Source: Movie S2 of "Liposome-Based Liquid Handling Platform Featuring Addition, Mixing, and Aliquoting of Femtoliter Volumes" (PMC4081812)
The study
The authors make cell-free giant unilamellar vesicles (GUVs), typically 5 to 10 µm across, and test them as femtolitre containers for reagents. The membrane is mainly the phospholipid POPC with added cholesterol. The vesicles hold sugars and an inert polymer (20-kDa PEG). Pairs are fused by electric pulses, and fused vesicles can change to a budded shape with two neighbouring daughter vesicles. Optical tweezers (an infrared laser) are used to move chosen vesicles.

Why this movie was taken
It examines neighbouring daughter vesicles after budding, while optical tweezers pull on GUVs. It is a single grey-scale panel that looks like brightfield, with no fluorescent marker visible. Other vesicles and small particles lie in the field and are not identified by the paper. The reagents in these vesicles, the temperature (probably room temperature), the frame interval and the total duration are not stated, and no clock is printed. Scale bar 10 µm.

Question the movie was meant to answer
What is the physical relationship between two neighbouring daughter vesicles after budding, and how do they behave when pulled with optical tweezers?

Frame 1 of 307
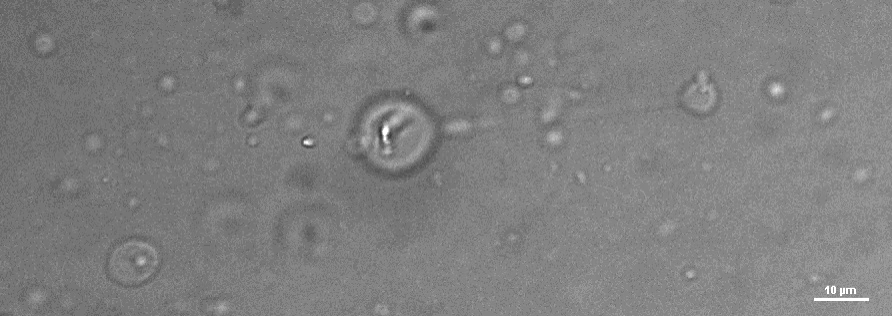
These giant vesicles are cell-free sacs, each bounded by a fluid POPC-cholesterol bilayer a few nanometres thick that resists stretching but bends easily and flows. Electrofusion adds membrane area faster than it adds the volume needed to fill a sphere, so the fused vesicle has spare membrane. In related work, crowding by enclosed polymers such as PEG favours using that excess to bud into two near-spheres, since this frees volume for the polymer. Budding alone does not show whether the daughters have separated or still share a membrane neck. Pulling tests this: separate vesicles should part freely, whereas joined ones should draw lipid into a narrow tube that pulls back.

The likely pair is already far apart. A round vesicle about 13 µm wide, with irregular bright material within its outline, lies roughly 55 µm centre to centre from a smaller one about 6 µm wide. A very faint, nearly straight line runs between them, starting near an elongated body beside the larger vesicle. This is probably a membrane tether under tension, though one frame cannot prove continuity. A small dim body sits on the rim of the small vesicle; it could be debris or something a laser trap holds, but one frame cannot show which vesicle the laser grips. The large vesicle's round outline suggests that most of its membrane is not slack. A separate vesicle of about 9 µm and many small particles lie nearby, with no visible link to the pair.

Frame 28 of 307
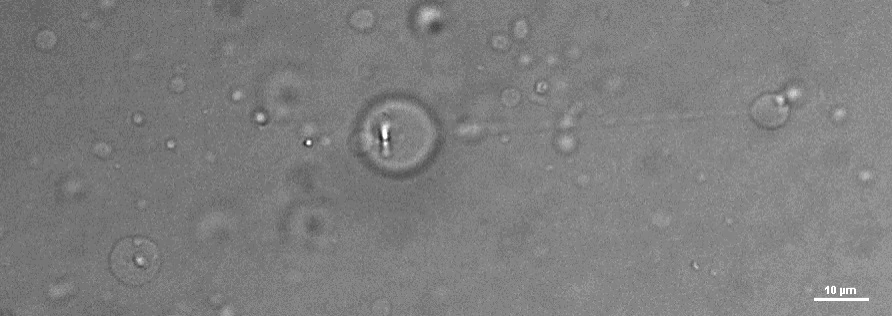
The small vesicle is being stretched further from the larger one, and the pair behaves as though a membrane connection still links them. After staying almost still, the small vesicle sets off in the last third of the interval and quickly reaches a steady pace, widening the centre-to-centre distance from about 55 to 68 µm. Nearby particles drift only 1–3 µm the same way, so bulk flow alone is unlikely. The steady pace fits a laser drawing it along, perhaps by the small bright body that moves with its rim.

The faint line lengthens with it and remains nearly straight, strengthening the tether interpretation. A fluid bilayer can lengthen such a tube by supplying lipid from excess area, without stretching its membrane much. Neither vesicle visibly shrinks, as expected if the tube is very thin. The large vesicle shifts almost 1 µm toward its partner around bright material that stays fixed. A pull from the tether would do this, though local drift runs the same way.

The elongated body moves about 2 µm outward. It may be a swelling on the tube carried with its lipid, but nearby drift is similar. No link is resolved between it and the large vesicle, so continuity there remains unproven.

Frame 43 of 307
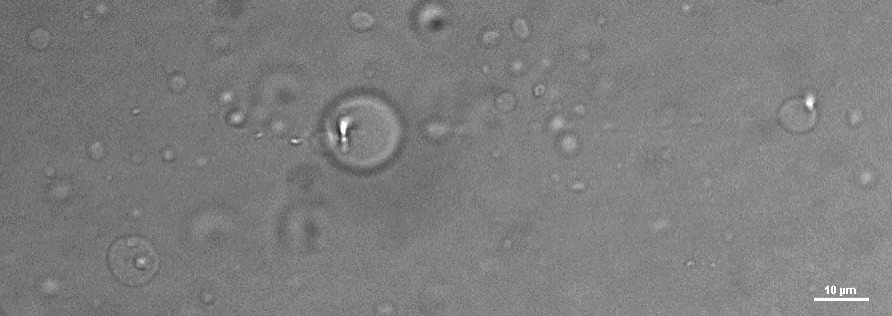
The pair is now stretched from both ends in turn, from about 68 to 80 µm between centres. The small vesicle first moves about 4–5 µm outward, then stops; later the large vesicle moves about 7 µm the opposite way while the small one holds its place. Most neighbours drift only 1–2 µm, so the large vesicle is probably being pulled by the laser, though no beam is visible.

Early in the interval a free bright particle meets the bright body on the small vesicle's rim and merges with it, leaving one larger, brighter spot. The spot is therefore probably a load of material gathered in a trap, through or beside which the small vesicle is held.

The elongated body follows the large vesicle by about 6 µm, well beyond local drift. This corrects the earlier suggestion that drift might explain its motion, and favours attachment to the pair, although flow in the vesicle's wake could contribute.

The line is fainter, with only segments traceable, so thinning or defocus are possible and unbroken continuity is unproven. A tense tether would quickly drag back a free vesicle this small, so its staying put also suggests that something holds it, unless slack membrane keeps the tether force very low. Neither vesicle clearly shrinks.

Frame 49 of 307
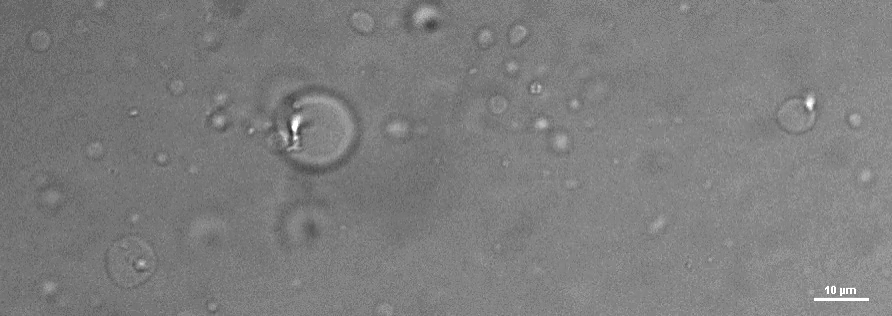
The large vesicle is still being drawn away from its small partner, and the pair lengthens by another 8 µm or so without either daughter visibly shrinking. The small vesicle hardly moves, while most neighbours drift only 1–2 µm. The movement comes in two similar steps, but even free particles pause with them, so the pauses are probably repeated images rather than membrane resistance.

The elongated body follows by about 7 µm, as does a fainter speck behind it, strengthening the case that both ride on a lipid strand from the large vesicle. The strand across the remaining gap is now barely traceable, so its continuity is still unproven. If it is a tube about 0.1 µm wide, 8 µm more needs only 2–3 µm² of lipid, under 1% of the large vesicle's membrane.

The large vesicle's bright material lies on its leading side, possibly the laser's grip, and the vesicle runs into small particles there.

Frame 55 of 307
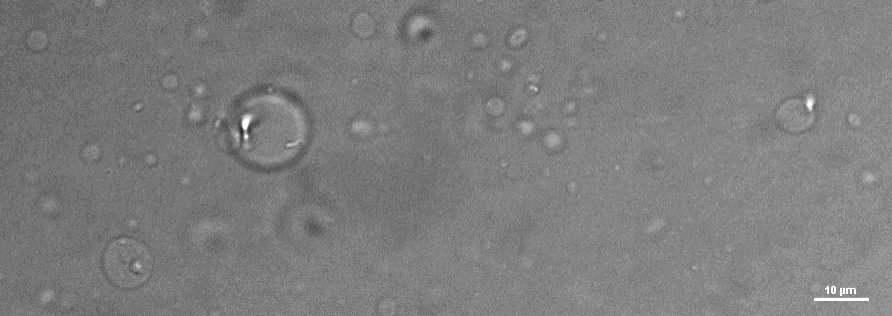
The large vesicle is still being towed away from its nearly motionless partner, stretching the pair from about 88 to 97 µm between centres. Both vesicles keep their outlines, so any tether is drawing too little lipid to notice. The bright inclusion keeps pace at the leading side, consistent with the laser pulling the vesicle there, though the trap is not visible.

The elongated body follows by only about 6.5 µm, so its gap behind the vesicle widens from about 14 to 16 µm. The gap grows nearly in proportion to the whole pair, leaving the body about one-sixth of the way along it. A bead on an evenly stretching tube would do this. Free-looking particles ahead are also pushed about 3–4 µm, showing that a moving vesicle this large drags the surrounding fluid. The body outruns them, so wake flow probably contributes but seems too weak to be the whole cause. The line remains too faint to establish continuity.

A short, curved strand near the inclusion stays almost fixed while the vesicle passes, ending near its trailing edge. Material in the lumen would normally travel along, so this strand probably lies outside, above or below the vesicle, correcting my assumption that all the irregular material was internal.

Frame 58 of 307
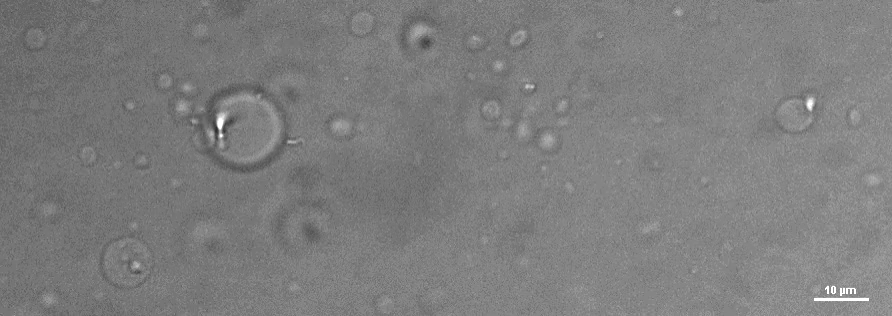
The large vesicle is towed nearly 5 µm farther while its small partner stays in place, so their separation keeps growing, to about 100 µm. Both remain round and unchanged in size, showing neither strong deformation nor visible loss of membrane. The bright inclusion again keeps its place near the leading side, as expected if the trap pulls there.

The short strand has now come clear of the vesicle's trailing edge almost where it was before. The membrane shows no dent or tear as it passes, so the strand was very probably above or below the vesicle, supporting the previous note's correction. It is probably stuck to the chamber surface, since the wake tilts it only slightly while the elongated body travels about 3.5 µm. An anchored membrane tubule touching the vesicle is still possible.

The elongated body again keeps its place about one-sixth of the way along the lengthening pair. Most free particles ahead move only 1–2 µm, so riding on a stretching tube explains its motion better than wake flow alone. No continuous tether can be traced.

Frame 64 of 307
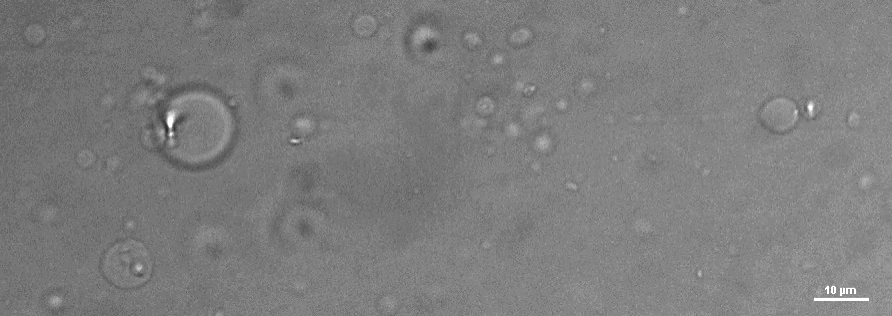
The small vesicle has probably slipped out of its hold and is being drawn toward its partner. It stays put during the first half of the large vesicle's roughly 9 µm advance, then shifts nearly 3 µm inward, leaving behind the bright spot that had touched its outer edge. Its neighbours drift only 0–1 µm, so flow alone is unlikely. A membrane tether whose pull exceeded the hold would explain the direction and timing, although no line can be traced. In other liposome work, too, a bead leaves its laser trap when the membrane's pull exceeds the trapping force (PMC4384090). This is the best evidence yet that the daughters remain joined.

The bright spot stays exactly where it was. It earlier grew by gathering a free particle, so it is probably material held in a second, stationary trap, which fits the idea that something held the small vesicle. The similar bright feature moving with the large vesicle may likewise be material gathered in its own trap.

Both vesicles stay round, and separation still grows to about 106 µm. The elongated body follows by 7 µm past the motionless strand, which is therefore probably stuck to the chamber surface.

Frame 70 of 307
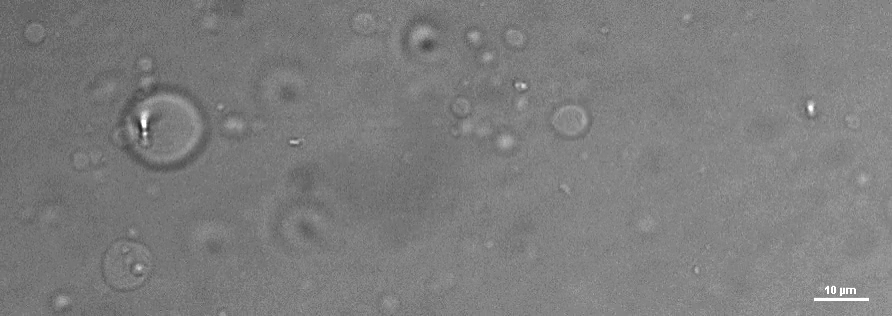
The small vesicle is being hauled rapidly back toward its partner, the recoil expected from a stretched membrane tube once its far end is released. It travels about 38 µm while the large vesicle advances only 5 µm, cutting their separation from about 107 to 74 µm. Particles in its path are pushed roughly 4–7 µm, so it is moving through the fluid rather than drifting with it.

Its speed falls only slightly although the gap shrinks by about 30%. A lipid tube could do this: its pull depends on membrane tension and stiffness rather than length, and surplus lipid flows back into the vesicles. In other liposome experiments, an established membrane tube lengthens or shortens at a nearly constant force of about 4 pN (PMC4384090).

The elongated body moves about 12 µm toward the large vesicle, nearly half of it after that vesicle has almost stopped. Wake flow cannot explain this, which strongly favours a swelling on the retracting tube, though the tube remains untraceable.

As towing ends, the large vesicle recentres about 1 µm on its bright feature, consistent with a trap there and with less drag and tether pull. The other bright spot stays fixed.

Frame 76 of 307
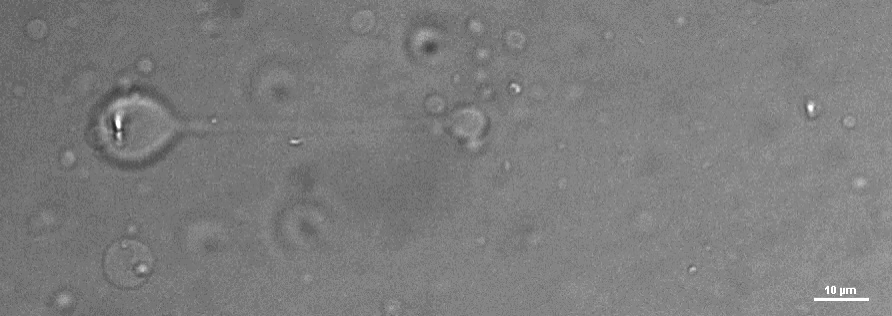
The two daughters are now visibly one continuous membrane system. As the small vesicle recoils another 18 µm, the elongated body disappears into the large vesicle's near side, which abruptly becomes a teardrop with a wide neck. From this neck a faint tube can be followed nearly to the small vesicle. This supports the body being a swelling on the tether that returned lipid and fluid to the large vesicle, and it supersedes my doubts about continuity.

A taut round vesicle cannot become a teardrop at constant volume without surplus area. Returning lipid has probably lowered the tension, which lets the tube widen, so my 0.1 µm estimate no longer fits near the neck. Better focus may also help reveal the tube.

The large vesicle keeps its teardrop shape as towing resumes for about 5 µm, yet the separation shrinks from about 73 to 60 µm. The recoil covers roughly half its previous distance, perhaps because tube tension has fallen or because the small vesicle is pushing particles about 5 µm ahead of it.

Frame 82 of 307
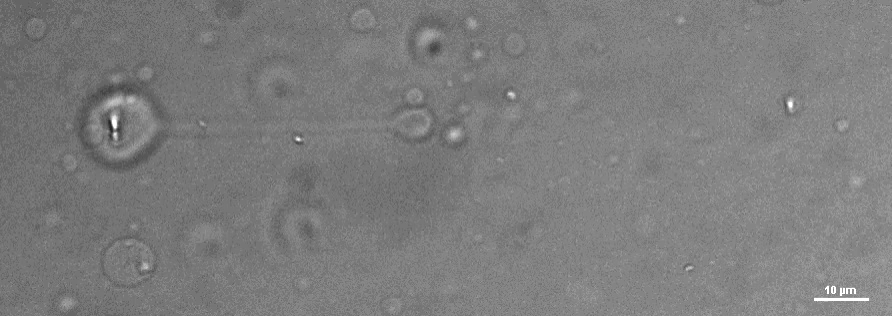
The tether now reads as a continuous tube joining both daughters, and their recoil is losing speed. The small vesicle travels about 10 µm toward its partner, against 18 µm before, with less in the second half, and the separation falls from about 60 to 53 µm. It has become pointed where the tube enters it, as expected if the tube pulls on that spot. A bright particle that had touched its rear is left behind, while a small vesicle beside it is carried about 4 µm along.

The tube now looks like a faint band about 1–2 µm wide, though blur may exaggerate this. A shorter, wider tube fits a slacker membrane, and its weaker pull would explain the slowing. The large vesicle rounds up, its wide neck shrinks to a small point, and it recentres about 1.6 µm on its fixed bright feature. All three fit a weakening pull as fluid and lipid redistribute between neck, tube and vesicle.

The other bright spot, fixed until now, moves about 4 µm toward the pair late in the interval, beyond local drift. This fits material carried in a steered second trap and argues against a stuck particle.

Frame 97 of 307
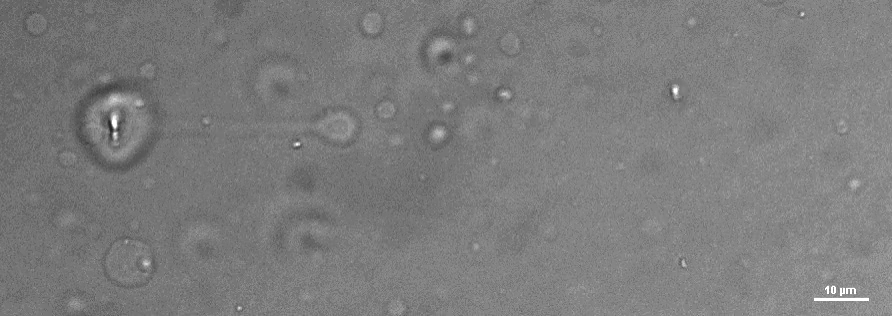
The daughters are still being drawn together through their shared tube, but the recoil is fading. The small vesicle travels about 13 µm, shortening the separation from about 53 to 40 µm. The second bright spot glides about 21 µm toward the pair at nearly constant speed, strengthening its reading as material carried by a steered trap. Against that steady motion, the small vesicle slows gradually, by roughly a third between the start and end of the interval, as expected if falling membrane tension leaves less force to overcome fluid drag.

The small vesicle now tapers gradually into the tube, so its membrane is slack enough to deform under a gentle pull. Lipid returning from the shortening tube probably supplies that slack. Meanwhile the large vesicle loses its remaining point and recentres about 1 µm on its own, nearly stationary bright feature, consistent with a weaker pull.

The neighbouring small vesicle is carried about 5 µm but falls progressively behind. Flow probably carried it, whereas the tethered daughter is actively pulled.

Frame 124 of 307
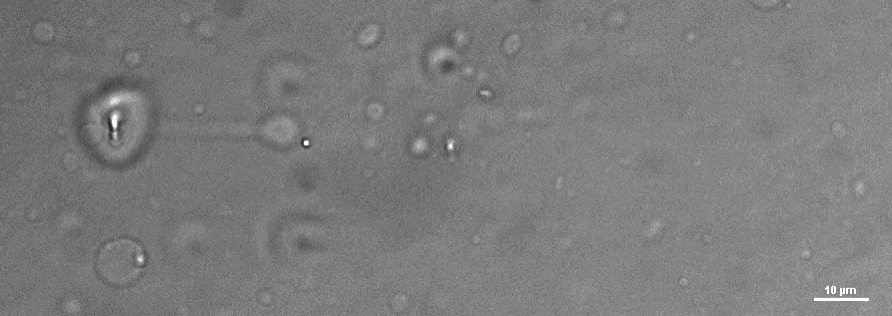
The daughters are still retracting along their shared tube, but little driving force remains. The small vesicle travels about 10 µm, half of it in the first third of the interval and the rest at roughly half that speed, closing the separation from about 40 to 30 µm. It keeps moving while the second trap's bright load pauses, so the trap is not pushing it. Only at the end does that load sweep about 30 µm closer, and it is still some 30 µm away.

The tube now appears as a two-edged band, perhaps 2 µm wide, although defocus may widen it. As membrane tension falls, a bilayer tube can shorten by becoming fatter. Some of its lipid may therefore stay in the tube, qualifying my emphasis on lipid returning to the vesicles. The large vesicle's changing, slightly irregular outline also suggests slack membrane.

The small vesicle passes a bright particle that stays nearly in place, while the neighbouring vesicle moves only about 2 µm, close to background drift. Inward movement this far remains specific to the tethered daughter.

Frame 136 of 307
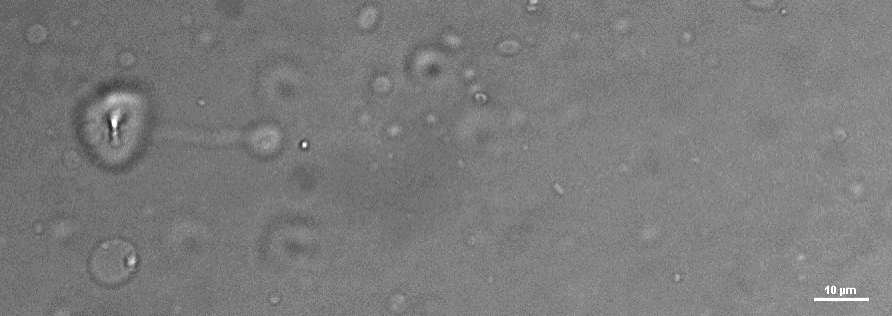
The recoil has nearly run out, yet the daughters remain joined, so slackening membrane rather than a broken tether best explains the slowing. Separation falls only from about 30 to 28 µm. Roughly 1 µm of the small vesicle's inward travel comes in a late step shared with untethered neighbours, leaving little that the tube itself must have produced.

The tube persists as a faint two-edged band, tilting as the small vesicle shifts 1–2 µm sideways. That vesicle loses its taper and rounds up, consistent with a weaker pull, though better focus may sharpen its outline. The trapped large vesicle grows more angular, which a taut membrane would resist, supporting surplus area. With little tension left, the wide tube can persist without pulling hard.

The second trap's bright load comes about 9 µm closer, apparently picks up an unrelated bright neighbour, and is carried to the field's edge, where it stops being visible. The daughter moves with no visible trap on it, so its last inward travel owes nothing to the laser.

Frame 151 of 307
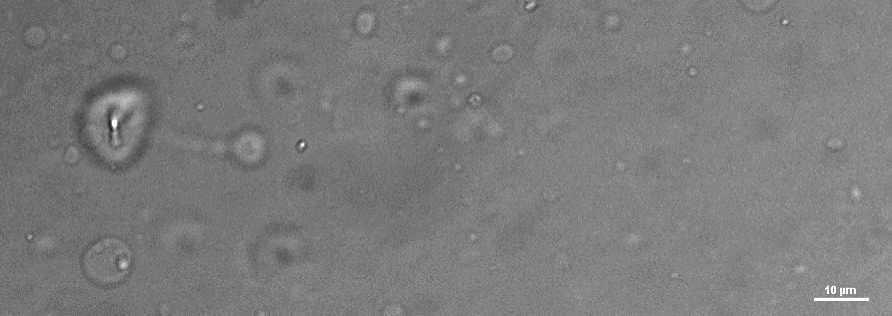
The daughters have almost stopped retracting but stay joined, as expected when their shared membrane is too slack to pull hard. Separation falls only from about 28 to 25 µm, in a small early step and a larger late one with little movement between. Part of the late step is drift shared with untethered neighbours, so the tube's own contribution is probably 1–2 µm.

The tube is still traceable but fainter, and it bends slightly and tilts as the small vesicle shifts sideways. A tense tube would straighten, so the bend supports low tension. A faint bulge close to the small vesicle may be membrane and fluid collecting in the tube. The large vesicle keeps its angular outline, consistent with surplus area.

The steered trap apparently catches the small vesicle that was swept along behind the daughter in the recoil. That vesicle jumps about 17 µm to one side of the pair's axis, then about 22 µm back across it, and is gone from view in the next image. It trails no visible tube and the daughter hardly responds, so nothing suggests that it belongs to the joined system.

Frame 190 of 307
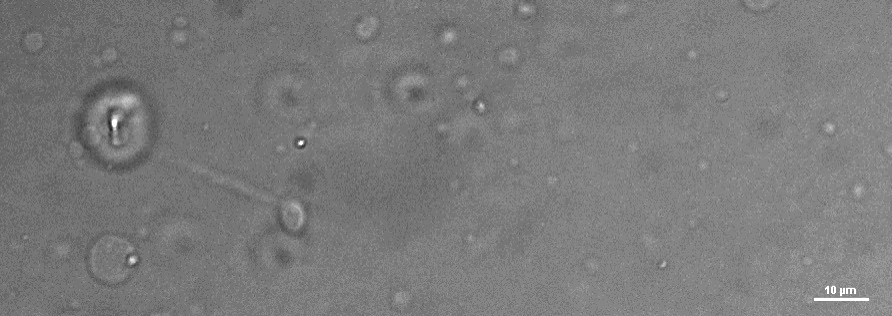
The trap has very probably taken hold of the small daughter, which is moved about on its tether without breaking it. It first jumps about 4 µm inward and sideways, bringing the pair to about 21 µm, their closest yet, and turns abruptly from round to oval. It is then swung out to about 31 µm, where it rounds up and creeps back only about 1 µm, as a free vesicle on a slack tether should. A second abrupt jump of about 11 µm swings it sideways and makes it oval again. It is brought in to about 29 µm and out to 36 µm, where it stays fixed to within a fraction of a micrometre. Most neighbours shift only 1–2 µm.

The jumps, the fixed hold and the repeated link between movement and oval shape argue against wandering or flow. No bright spot marks the vesicle, as expected if such spots are trapped material and not the beam itself. The oval, about 4 by 7 µm at its narrowest, shows that this daughter has surplus membrane for the trap to deform.

The tube bends as the vesicle is swung inward and straightens when extended, as a slack, fluid membrane tube should. The bulge beside the small vesicle merges into a smooth taper, so its lipid and fluid were probably redistributed.

The large vesicle gradually becomes rounder. Lengthening a tube 1–2 µm wide could use tens of square micrometres of lipid, enough to take up some of its slack, though optical blur makes that width uncertain.

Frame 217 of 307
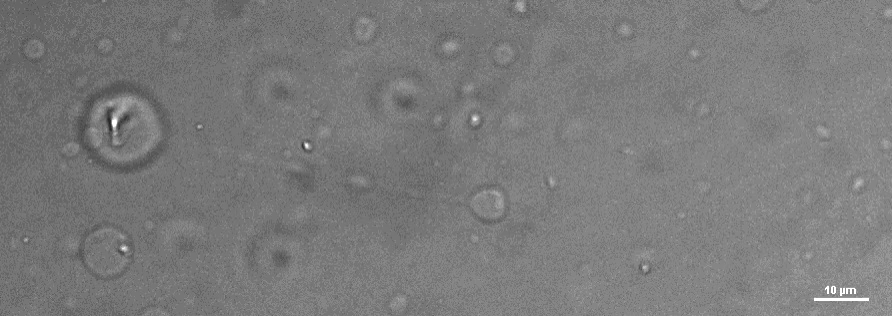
The pair is being stretched hard again, and the shared tube lengthens by thinning rather than breaking. Separation barely rises at first, then grows from about 36 to 68 µm. The small vesicle soon advances at the same steady pace as the trap's earlier bright load, and most neighbours shift only 1–2 µm, so the laser is almost certainly pulling it.

The broad band narrows to a fine line beside the small vesicle, while its remaining contents gather into elongated swellings nearer the large one. The clearest swelling then moves about 13 µm outward as the small vesicle advances. Enclosed fluid cannot leave a thinning tube instantly, so it probably collects in these beads while lipid flows around them; tension above a small threshold is known to make wide lipid tubes pearl (PMC3211838). This closely matches the elongated body seen at the start, strongly supporting its reading as a tube swelling.

The small vesicle fills out from an oval to a teardrop about 6 µm wide, perhaps receiving fluid from the tube, or because the tether's pull now shapes it more than the trap does. The large vesicle is drawn almost 2 µm toward its partner while its own trap stays fixed, consistent with a stronger pull. By the end the tube is traceable only in segments, probably because it is so thin.

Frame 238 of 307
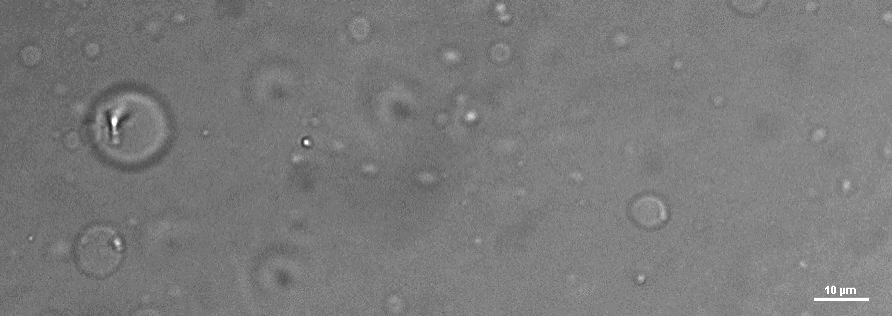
The daughters are being pulled from about 68 to 96 µm apart, and the slack that let them deform is being used up. The small vesicle travels about 30 µm at a steady rate, with a brighter leading edge that may mark the laser's grip, and changes from a teardrop to nearly round. Higher membrane tension gives a thinner tube and shrinks its tapered neck, explaining the rounding and why the tube itself is no longer traceable.

The large vesicle loses its bulge and becomes a smoother, slightly broader circle, as a tightening membrane should. It shifts about 1 µm farther toward its partner while its trap stays fixed and many neighbours drift slightly the other way. That displacement suggests the tether is pulling harder against the laser.

Two swellings lie on the line between the daughters, with a fainter probable third nearer the large vesicle. The clear pair moves outward together, the leading one by about 12 µm, so the hidden tube probably still carries them. The spans on both sides lengthen, suggesting that both daughters supply lipid, although swellings can also slide along a tube.

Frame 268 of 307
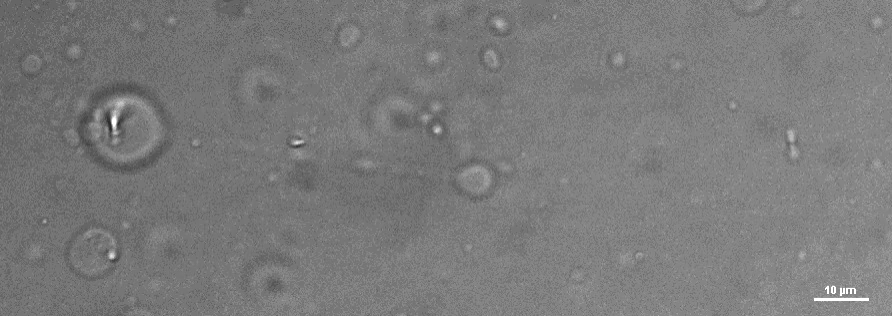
The shared tube survives its longest extension yet, then springs the small daughter back, repeating the recoil of a membrane tether when its end is freed. Separation grows steadily from about 96 to 120 µm, then falls within a few images to 87 and 64 µm. A small particle that had ridden on the vesicle's outer edge carries on outward as the vesicle turns back, and more particles then gather with it into a short chain. The moving trap has therefore probably lost the vesicle, perhaps because the tether's pull and the drag together exceeded its grip. Neighbours away from its path shift only 1–2 µm.

The two swellings again lie on the line between the daughters. The leading one moves outward about 13 µm during the pull, then reverses by about 10 µm early in the recoil and some 24 µm by the end, strongly supporting beads carried on a hidden tube. The other is lost from view late in the recoil; it may have merged or faded.

The large vesicle is displaced furthest from the centre of its fixed trap, almost 4 µm, at the longest extension, and settles back about 1.5 µm during the recoil, consistent with a weakening pull. Both daughters become pointed toward each other, as expected if returning lipid lowers tension and widens their necks. A second recoil shows that stretching did not sever the connection.

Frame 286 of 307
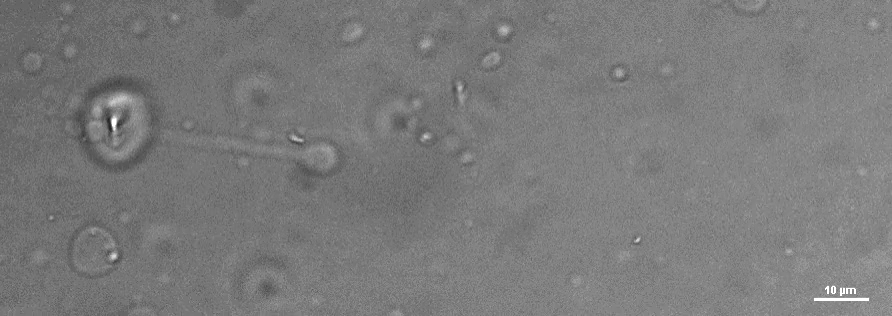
The second recoil is running down as the first did, and the shared tube returns to view by becoming shorter and fatter. The small daughter travels about 28 µm inward, cutting separation from about 64 to 37 µm, but its steps shrink to under a third of their initial length. It moves fastest while the probable steered trap hardly moves far away, and slows as that trap sweeps about 60 µm closer. The retracting tether, not this trap, therefore drives it.

The remaining swelling follows the small daughter inward, lengthens and blends into a nearly uniform two-edged band about 2 µm wide. Its fluid has probably spread into the widening tube, as expected when membrane tension falls.

The large vesicle loses its point, then flattens on the side facing its partner, narrowing by about 2 µm while growing slightly taller. A taut membrane would resist this, so lipid returning to the daughters has probably restored slack, although its own trap could also deform it. Stretching and relaxation appear repeatable, supporting an intact, fluid connection.

